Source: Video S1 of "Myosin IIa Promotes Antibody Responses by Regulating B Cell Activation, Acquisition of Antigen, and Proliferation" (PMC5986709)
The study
The authors delete Myh9, the gene for the myosin IIa heavy chain, in mouse B cells and test what this motor protein does in B cell development, activation, antigen uptake, migration, division and antibody responses. Myosin IIa is the only class II myosin expressed in lymphocytes.

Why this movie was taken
It is part of the in vitro tests of adhesion and motility. Primary mouse B cells were placed on glass coated with the adhesion molecule ICAM-1, in the presence of 1 μg/mL of the chemokine Cxcl13, and filmed by time-lapse. Two panels side by side: left, labelled "Myh9 het", CD23Cre+ Myh9 fl/wt cells (one Myh9 copy deleted; the control); right, labelled "Myh9 ko", CD23Cre+ Myh9 fl/fl cells (both copies deleted). The images are greyscale and look like transmitted light; no fluorescent marker is mentioned. 80 frames; frame interval, total duration and scale are not given in the text available, and no clock or scale bar is visible in the frames shown.

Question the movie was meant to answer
How do B cells with and without myosin IIa move and what shapes do they take on an ICAM-1 surface with Cxcl13, and do the two panels differ?

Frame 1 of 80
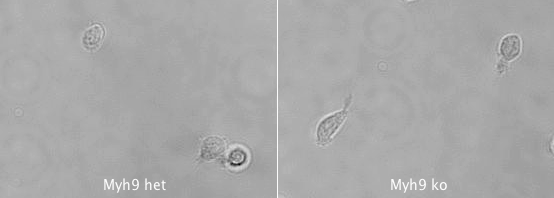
These are primary mouse B cells crawling, or ready to crawl, on ICAM-1. Their integrin LFA-1 grips this ligand, while Cxcl13, sensed through CXCR5, activates integrins and polarizes the actin cytoskeleton. In leukocytes generally, actin polymerization pushes the front outward, while myosin IIa pulls on actin filaments behind it, squeezing the cell body forward and helping the rear (the uropod) let go of its adhesions. Cxcl13 is presumably uniform here, so cells should wander rather than head toward a source. Deleting Myh9 removes that contraction, testing whether a B cell can still hold its shape, detach its rear and travel.

At the start, the control cells are fairly compact: one is a short oval, and another has spread into a flat, low-contrast disc with fine projections at its edge. It touches a round, strongly refractile cell that is probably poorly attached or dying. Both knockout cells fully in view are already polarized: one tapers into a long, narrow tail, and the other has a rounded body with a ragged appendage. Such tails would fit rears that fail to retract without myosin IIa, but normal migrating B cells also form uropods, and one frame with so few cells shows neither direction of travel nor whether the tails persist.

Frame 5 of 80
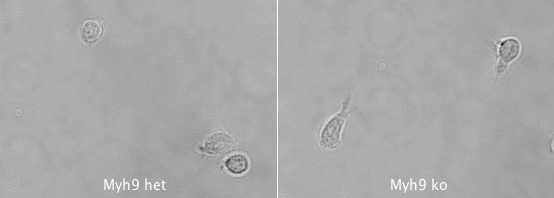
The flat control cell is polarizing. Its round outline becomes a fan, with a broad, thin margin opposite a small dense point, and the fine projections around that point largely disappear as it compacts. This probably reflects actin-driven spreading at the front while myosin IIa gathers the rear into a uropod. Its refractile neighbour separates from it, puts out a short knob and draws most of it back in while the body becomes less refractile. I should correct my earlier suggestion that it was dying: it behaves like a live, loosely attached cell. The other control cell only rounds up and shifts slightly.

The knockout cells keep their tails. The tapered cell's tail tip stays in place while its body shifts slightly away, and the second cell's appendage thins and lengthens a little as fine projections appear on its flank. Protrusion therefore continues without myosin IIa, and the persistent tails fit poor rear release, though the interval is still short.

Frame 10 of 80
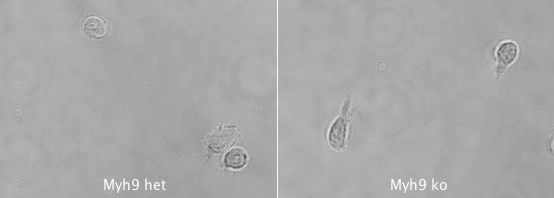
The flat control cell is now moving as a unit: its thin margin pushes on with ruffled, sharp-edged folds, while the dense point at the opposite end follows and becomes less distinct. Front protrusion and rear advance are therefore roughly coupled, as expected if one remaining Myh9 copy supplies enough contraction to release LFA-1–ICAM-1 adhesions. Its rounder neighbour draws close again, and the isolated control cell shifts a little and loses contrast, probably by flattening.

The tapered knockout cell narrows and pivots rather than travels. Its body swings toward the line of the tail, whose tip holds its place, so the tail probably acts as an adhesive anchor that the cell cannot pull free. The second knockout cell loses the fine projections and dark spot on its flank, showing that small protrusions can be withdrawn without myosin IIa, perhaps by actin disassembly. Its body shifts slightly toward its appendage, which weakens my reading of that appendage as a stretched, trailing rear.

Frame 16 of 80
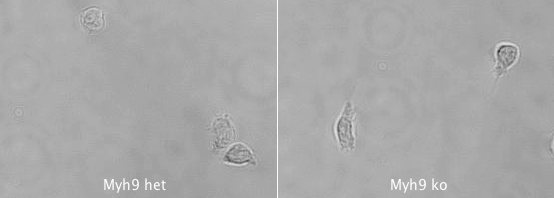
The control cells keep repolarizing and moving. The flat cell draws in its broad, ruffled margin and becomes a narrower oval while its body advances, leaving fine projections at the rear, probably retraction fibres. Its neighbour changes fastest: it puts out a knob on one side, then another on roughly the opposite side, and flattens into a dome with a pointed corner. This looks like competing protrusions before a stable front is chosen. The isolated cell creeps a fraction of its diameter and stays flat.

The tapered knockout cell swings its body under the tail, which shortens and thickens into the body, leaving a faint thread beyond. The opposite end grows ragged but barely advances. The tail is therefore not a fixed anchor, as I suggested earlier: it can partly withdraw without myosin IIa, perhaps through membrane tension and adhesion turnover, while the thread probably remains attached. The second knockout cell broadens at its blunt end, and its appendage also shortens to a thin thread. Neither travels far.

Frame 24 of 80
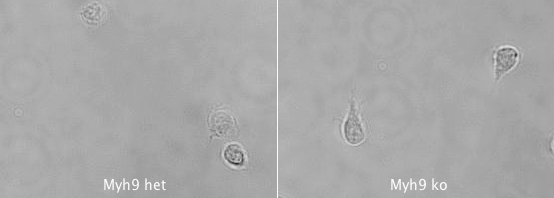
The flat control cell re-forms its front and advances while its rear lets go. Its outline first turns ragged all round, with a spiky appendage trailing on the side nearest its neighbour. It then spreads a broad, smooth, thin margin on the far side, and the appendage shrinks to a short spike as the body moves off, opening a gap between the cells. The neighbour draws its pointed corner out into a thin projection, takes it back and becomes compact, probably by cortical contraction. The isolated control cell creeps about a third of its diameter while staying flat.

The knockout cells remodel with little net movement. The tapered cell's ragged blunt end becomes smooth and round, while its tail narrows and lengthens again. The shortening I noted was therefore temporary, and its persistence again favours poor rear retraction. The second cell's ragged appendage becomes a smooth taper, probably by merging into the body. Myosin IIa is thus not needed to change shape here, but may be needed to turn shape changes into travel.

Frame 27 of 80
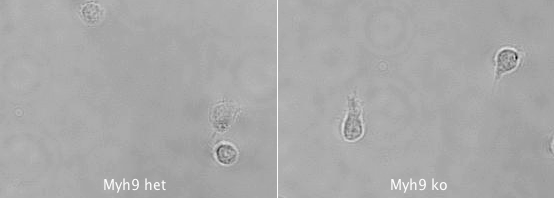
The flat control cell keeps travelling away from its neighbour, with front and rear now clearly distinct. Its thin margin ruffles and sends out fine projections at the front, while dense, granular cytoplasm gathers at the opposite end, fitting a uropod compacted by myosin IIa. The short rear spike is drawn into a thin thread as the body moves off, probably a retraction fibre still held by LFA-1. Even control rears therefore release incompletely, but the thread does not stop the body. The neighbour rounds up and shifts sideways beneath the thread; its strong refractility suggests loose attachment, so crawling is uncertain. The isolated cell barely moves.

The tapered knockout cell thickens its tail into a ragged column with fine projections at the tip, and its blunt end shifts slightly toward it. This weakens my reading of the tail as a purely passive, stuck rear: it may also be protruding. The second cell rounds its body, leaving a narrower, sharply demarcated tail. Neither knockout cell travels appreciably.

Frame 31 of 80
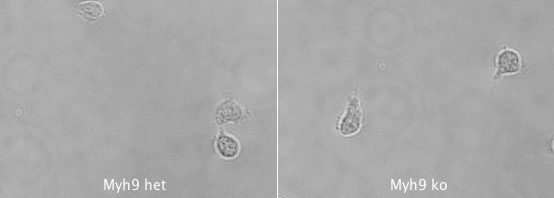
The flat control cell is changing direction. Its leading margin fades on the far side and fine projections now extend from its flank, while the dense, granular rear disperses into a small corner and moves up behind the body. The rear thread is no longer distinct, so it has probably been released or drawn in. A uropod that can be dismantled and rebuilt fits contraction that is repositioned as actin growth shifts. The refractile neighbour moves toward this cell early on, sprouts short projections along one side, then withdraws most of them as a single spike grows toward the flat cell and shortens to a point. The isolated cell lengthens into an oval and puts out fine projections at one end.

The tapered knockout cell shortens: its blunt end shifts toward the tail, whose column merges into the body while the thread at its tip stays put. The blunt end can therefore follow without myosin IIa, though this does not settle whether the tail is front or rear. The second cell becomes squarer but stays in place, its tail knobbly and still tethered by a thread.

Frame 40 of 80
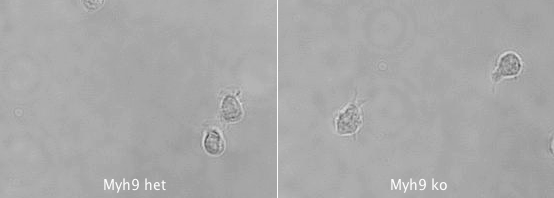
The control cells show two sides of motility: one resets its shape while the others travel. The flat cell first stays spread, with a granular corner, then broadens its base into a triangle and abruptly compacts into a smooth oval, leaving fine projections at the end away from its neighbour. It barely moves, so this is probably cortical contraction between bouts of spreading. The neighbour loses its spike and moves steadily sideways by over half its diameter, briefly putting out paired short projections on its leading side. That favours crawling, which I had doubted, though loose drift remains possible. The isolated cell travels partly out of view.

The tapered knockout cell absorbs its thick tail, briefly becomes a spindle with a second point opposite, then rounds up with thin threads at both ends. Its large tail can therefore collapse without myosin IIa, but its body hardly moves and a thread still reaches the old tip, fitting incomplete release of adhesions. The second cell's tail thickens into a knob as its body edges toward the held tip. That continues a slow approach which has brought it about half its width closer since the start, so this tail is not simply being stretched behind an advancing cell.

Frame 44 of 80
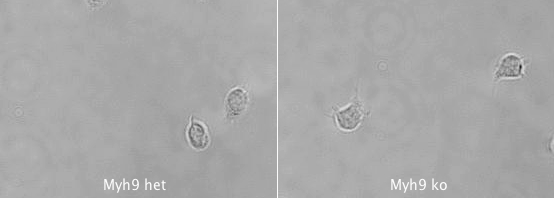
The control cells convert a change of polarity into travel. The formerly flat cell resets its axis: the fine projections at the end away from its neighbour disappear, a ragged fringe builds on the side facing the neighbour, and the body moves about a third of its length away from that fringe. The fringe is therefore probably the new rear, with retraction fibres being peeled off ICAM-1. The neighbour moves most of its width on a diverging path, and its fuzzy projections become one narrow spike. The spike points sideways to the movement and travels with the body, so it is not an anchored fibre, and whether it is uropod or protrusion is unclear.

The knockout cells again change shape almost in place. The formerly tapered cell loses the thread from its blunt end, which becomes a smooth curve, while spikes appear on both shoulders and the old tail thread holds. The second cell absorbs its knob into a broad, flat-based body and sprouts projections on the opposite flank, still tethered by a thread. Protrusions in several directions without sustained travel fit poorly coordinated contraction and release.

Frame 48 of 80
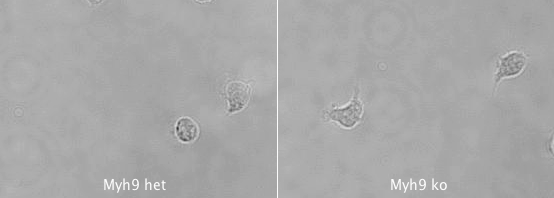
The control cells finish reorganizing their poles. The formerly flat cell condenses its ragged fringe into a dense, granular point, while the opposite end sends out a spike, then a fold, and widens into a thin, ruffled margin. This supports the fringe as the new rear: actin growth probably spreads the front while myosin IIa gathers cytoplasm and adhesions into a uropod. The body has advanced only slightly so far. The neighbour withdraws its spike early, then rounds up and moves about half its diameter. The spike was therefore a transient protrusion rather than a stable uropod, though with no clear front, drift still cannot be excluded.

The knockout cells stay tethered. The formerly tapered cell gathers its projections on one flank into a ragged lobe and loses those on the other, but keeps the old tail thread, so two arms now stretch from one body. The second cell loses most of its opposite-flank projections and redraws a tail along its persistent thread as its body shifts slightly away. That fits a rear adhesion it cannot release.

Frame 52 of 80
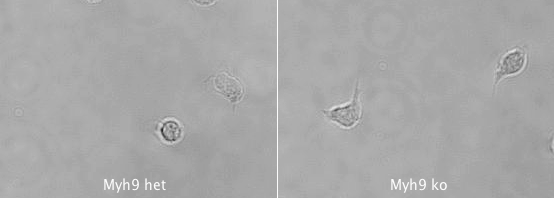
The formerly flat control cell now turns and moves, completing the polarity reset. It withdraws the spike on one shoulder, swings its thin margin toward the other side and advances a little under half its length, ending with a faint, thin fringe ahead of the body. The dense, granular point follows, broadens and leaves only a short thread, so the rear is mostly letting go, probably through myosin IIa contraction peeling LFA-1 off ICAM-1. Its neighbour moves over half its diameter in a broadly similar direction while becoming rounder and more refractile, then puts out a small knob on its leading side. Because most of the movement precedes the knob, weakly attached drift remains as plausible as crawling.

The formerly tapered knockout cell stays in place as its ragged lobe sharpens into a point, with a smooth, concave edge spanning to the tail arm. The cell therefore seems stretched between two adhesions, with membrane tension or remaining cortical actin perhaps smoothing its edge without myosin IIa. The second cell narrows into a spindle, its tail tip still held.

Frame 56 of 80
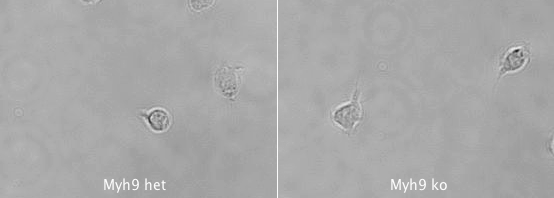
The control cells keep coupling new protrusions to movement. The flat cell steers again: it takes back the thin fringe on its old leading side, briefly spreads a fuzzy margin, then sends fine projections from both front corners, one of which lengthens. Its granular rear stays compact and swings behind the new front with only a stub of thread, fitting a uropod that myosin IIa holds together as actin growth shifts. The refractile neighbour moves over half its diameter while its knob persists on the leading side and narrows into a projection. Protrusion now accompanies sustained travel in the same direction, so crawling becomes more likely than drift.

The first knockout cell draws its pointed lobe into a rounder body, and a small point appears at the base. The lobe was therefore not a lasting second anchor, as I suggested; it probably collapsed under membrane tension or through adhesion turnover. The old tail thread still holds. The second cell grows fine spikes at its blunt end and shifts slightly that way, its tail tip in place: protrusion continues without effective rear release.

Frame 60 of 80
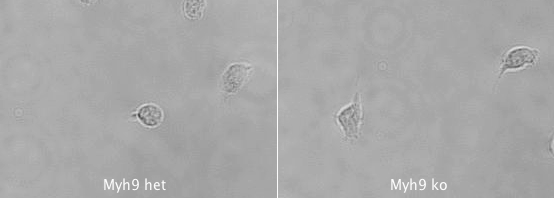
The control cells turn chosen protrusions into movement. The flat cell, which had two competing front corners, loses one and extends the other, then narrows into an oval and advances about a quarter of its length toward the surviving corner. Its granular rear disperses and follows, leaving faint threads that are probably retraction fibres. The neighbour lengthens its leading projection into a spike; the tip then holds its place while the body closes on it, shortening the spike. That strengthens the case for crawling: the tip probably gripped ICAM-1 while the cell drew itself forward. Another control cell moves further into view.

The first knockout cell pushes its ragged base away from the tail, stretching into a kite shape whose column tapers smoothly into the held thread. The second advances its blunt, ruffled end by roughly a quarter of its length and swings sideways, its tail thinning but still tethered. A knockout front can therefore carry the body along a little, but rear release still lags.

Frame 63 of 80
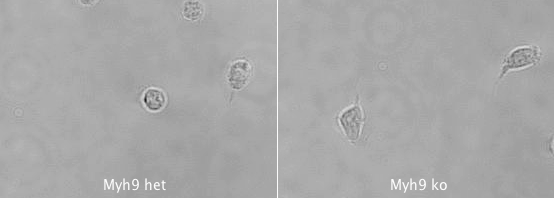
The refractile control cell abandons its front and turns. It loses the spike within about one frame, rounds up fully, then moves over half its diameter at roughly a right angle to the old spike. Fast retraction and rounding fit myosin IIa contracting the cortex. However, the spike did not become a lasting grip, as I suggested earlier, and movement by a round cell with no visible front makes drift of a loosely attached cell plausible again. The flat control cell rounds off its leading corner, compacts and shifts slightly forward, gathering a dense patch just behind its front, while its loose rear threads resolve into one thin tail. Its rear is therefore still partly held by ICAM-1, though the body keeps its compact shape.

The first knockout cell draws its column into the body, leaving just a thread at the old anchor, while its base becomes less ragged and barely advances. The second smooths into a pear shape with a spiky blunt end, creeping slightly from its tethered tail. Both still remodel without freeing their rears.

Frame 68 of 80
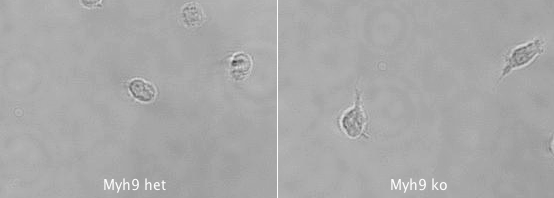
The refractile control cell re-spreads and builds a new front. It stays round for about one frame, then lengthens into a less refractile oval as it flattens, and puts out a knob that grows into a short projection. The body moves over half its diameter toward it, and the projection merges into the leading end. Flattening and protrusion that accompany travel favour crawling again, suggesting that rounding was a reset between bouts of polarity. The flat control cell advances modestly while its thin tail splits and fades to a faint remnant. Its rear attachment is therefore weakening, though fibres too thin to see in transmitted light may still hold. Its body shortens and the dense patch near its front broadens into a ridge beside fine projections on its flank, fitting cortical contraction, perhaps before another turn.

The first knockout cell re-forms a tapered column along its held thread while its body rounds and a spike grows at the base. The second narrows into a ragged spindle and creeps slightly forward, still tethered. Their tails are repeatedly absorbed and redrawn along the same attachments, consistent with contraction too weak to complete release.

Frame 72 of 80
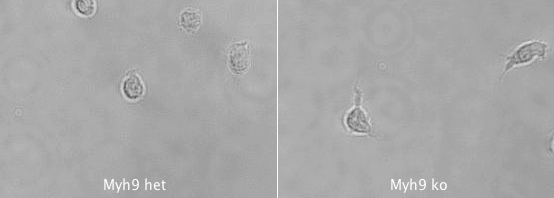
The control cells are relaxing and rebuilding their polarity. The flat cell first rounds up with its ridge still dense; then, over about two frames, the ridge shrinks to a small patch on one flank as the cell flattens into a low-contrast oval. Spiky projections grow at one end and the body shifts about a quarter of its length toward them. Several fine threads trail from the other end, along the line of the tail that had faded, so the rear was not yet free, but they do not stop the body. This supports a turn after compaction, with actin growth probably resuming as contraction eases. The refractile cell swings its long axis and moves about a third of its diameter early on. It then extends a tapered protrusion that blunts within a frame without carrying the body forward, so not every protrusion becomes a working front. Another control cell moves further into view.

The first knockout cell narrows its column sharply and draws its base into a pointed corner with a thread, its body nearly stationary between the two. The second bends, broadens its blunt end into a folded lobe and creeps slightly that way, its tail thinning but still tethered. Front remodelling continues, but sustained travel still does not follow.

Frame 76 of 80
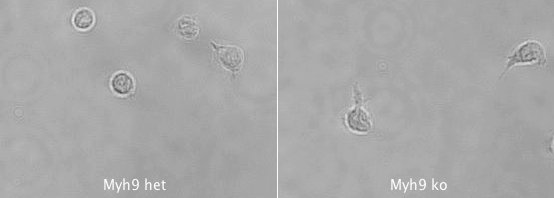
The control cells alternate between contracting into spheres and choosing a front. The refractile cell absorbs its short protrusion within about two frames and rounds up while shifting just under half its diameter, roughly sideways to where that protrusion pointed. The cell entering the field also rounds up, but travels in a different direction. Their divergent paths argue against a shared fluid flow, though loose individual drift remains possible; the rounding probably reflects cortical contraction by myosin IIa. The flat cell first spreads into a triangle with spiky corners, then keeps one corner as a tapered arm and loses the other. Its body smooths and shifts about a third of its width toward the arm, so one protrusion seems to have won, while a short rear thread persists.

The first knockout cell briefly sharpens its basal corner, then absorbs it, so that corner was not a lasting anchor. Its tail column frays with fine projections, but the tip holds. The second folds its blunt lobe into a rounder body, still tethered. Knockout cells can therefore round locally without freeing their tails.

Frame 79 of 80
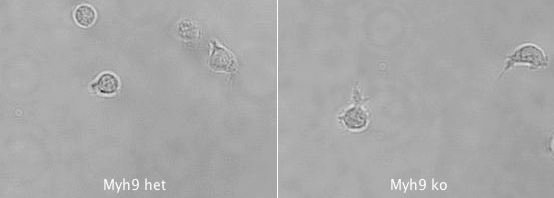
The control cells again turn new polarity into movement. The refractile cell travels steadily by over half its diameter while still round. Fine projections fringe its leading side early on, and a knob bursts out there within the last frame as a small projection at its rear nearly disappears. The knob follows the movement rather than starting it, so it cannot have pulled the body along; the fringe may have, but loose drift remains possible. The flat cell closes on its tapered arm, whose tip holds its place as the body shifts about a quarter of its width and the arm broadens into a corner. That fits a gripping front, with ragged retraction fibres behind.

The first knockout cell rounds up and grows spikes on one flank, its tail tip still fixed. The second arches into a crescent, probably stretched between its tethered tail and its spreading opposite end. In these few cells, losing myosin IIa spares protrusion and shape change, but goes with persistent tails and little net travel, consistent with poor rear release.

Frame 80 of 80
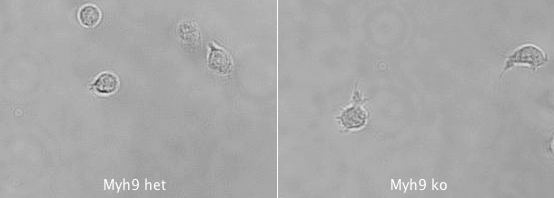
The control cells keep remodelling quickly, even over one frame. The refractile cell broadens the base of its new knob into a cone with fine, forked tips, while its body shifts only slightly the same way. Cytoplasm probably flows into the actin-built protrusion, but whether it becomes a working front is unresolved. The spherical control cell moves about a fifth of its diameter with no visible front, so loose drift remains possible. The flat cell smooths its rear as most of the ragged fibres disappear and its gripping corner stays put, consistent with myosin IIa contraction helping to free the rear, although a short stub remains. The low-contrast cell beside it lengthens.

The first knockout cell flattens and sharpens the spikes on its flank, and the second keeps its crescent; both tails remain tethered. The movie therefore ends with protrusion intact without myosin IIa but tails still unreleased. The few cells shown, and possible drift among the controls, limit any comparison of speed.

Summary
On ICAM-1 with Cxcl13, B cells probably move by coupling actin-driven protrusion and LFA-1 grip at the front to myosin IIa contraction that draws in the rear. Times are frame numbers because no interval is given.

The flat control cell formed a front and compact rear (frames 5–27), compacted and rebuilt both poles (31–48), then turned repeatedly. Its rear threads formed again and again but each lasted about a dozen frames at most, and it ended roughly three to four diameters from its start. The refractile control cell alternated between rounding and protruding and moved about six diameters, although loose drift may have contributed. The isolated control cell crept steadily in one direction, only about one diameter in its first 30 frames.

Both knockout cells kept protruding and reshaping but ended only about half a body length from their starts. The first shortened its tail at 16, absorbed its thick column by 40 and redrew it by 68, leaving a thread near the old tip. The second edged about half its width toward its tail by 40, then crept away (mainly 52–72), still tethered, and became a crescent by 79–80.

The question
The movie answers this partly. The panels differ clearly in shape. Control cells are mostly compact, rounding or spreading briefly, and they change direction (compare 1, 27, 48, 68 and 80). Knockout cells are tapered, spindle-shaped, multi-pointed or crescent-shaped, with persistent tails (same frames; two arms at 48, crescent at 80). Travel also differs, but less uniformly: two controls went several diameters, whereas the isolated control moved hardly more per frame than the knockouts and differed mainly in keeping its direction. This supports a role for myosin IIa in turning protrusion into travel, probably through rear release. In T cells, inhibiting myosin likewise gives multipolar cells and poor uropod detachment (PMC4136924), although T cells depleted of Myh9 became more motile on ICAM-1 with antigen (PMC3421155). The mechanism is inferred here, since neither contraction nor adhesion is labelled. Only two knockout cells are fully followed, drift may inflate control movement, and without time or scale no speed can be given.

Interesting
1. Knockout tails are absorbed and redrawn along threads that stay fixed for 50 frames or more (first cell from about 28, second from about 22, to the end). A few adhesions may outlast repeated collapse of the tail. I am fairly sure of the pattern but unsure of the cause: in T cells, blocking calpain also leaves LFA-1-bearing extensions stuck to ICAM-1 behind the cell (PMC2994845), so adhesion turnover could contribute. Image LFA-1 and talin by TIRF, and block LFA-1 late to see whether tails release.

2. Knockout cells still round up, absorb large tails and form smooth concave edges (40, 52, 79–80), and the second moved toward its own tail before moving away. Membrane tension, actin disassembly or residual myosin IIa could do this. My confidence in any one is low. Measure remaining protein, tether force and the effects of blebbistatin or actin drugs.

3. Round control cells move without a visible front (63, 79–80). This could be weakly adhesive crawling or drift; their differing paths at 76 argue only against a shared flow. I am unsure which. Track inert beads and LFA-1-blocked cells, and image the contact area by interference reflection.

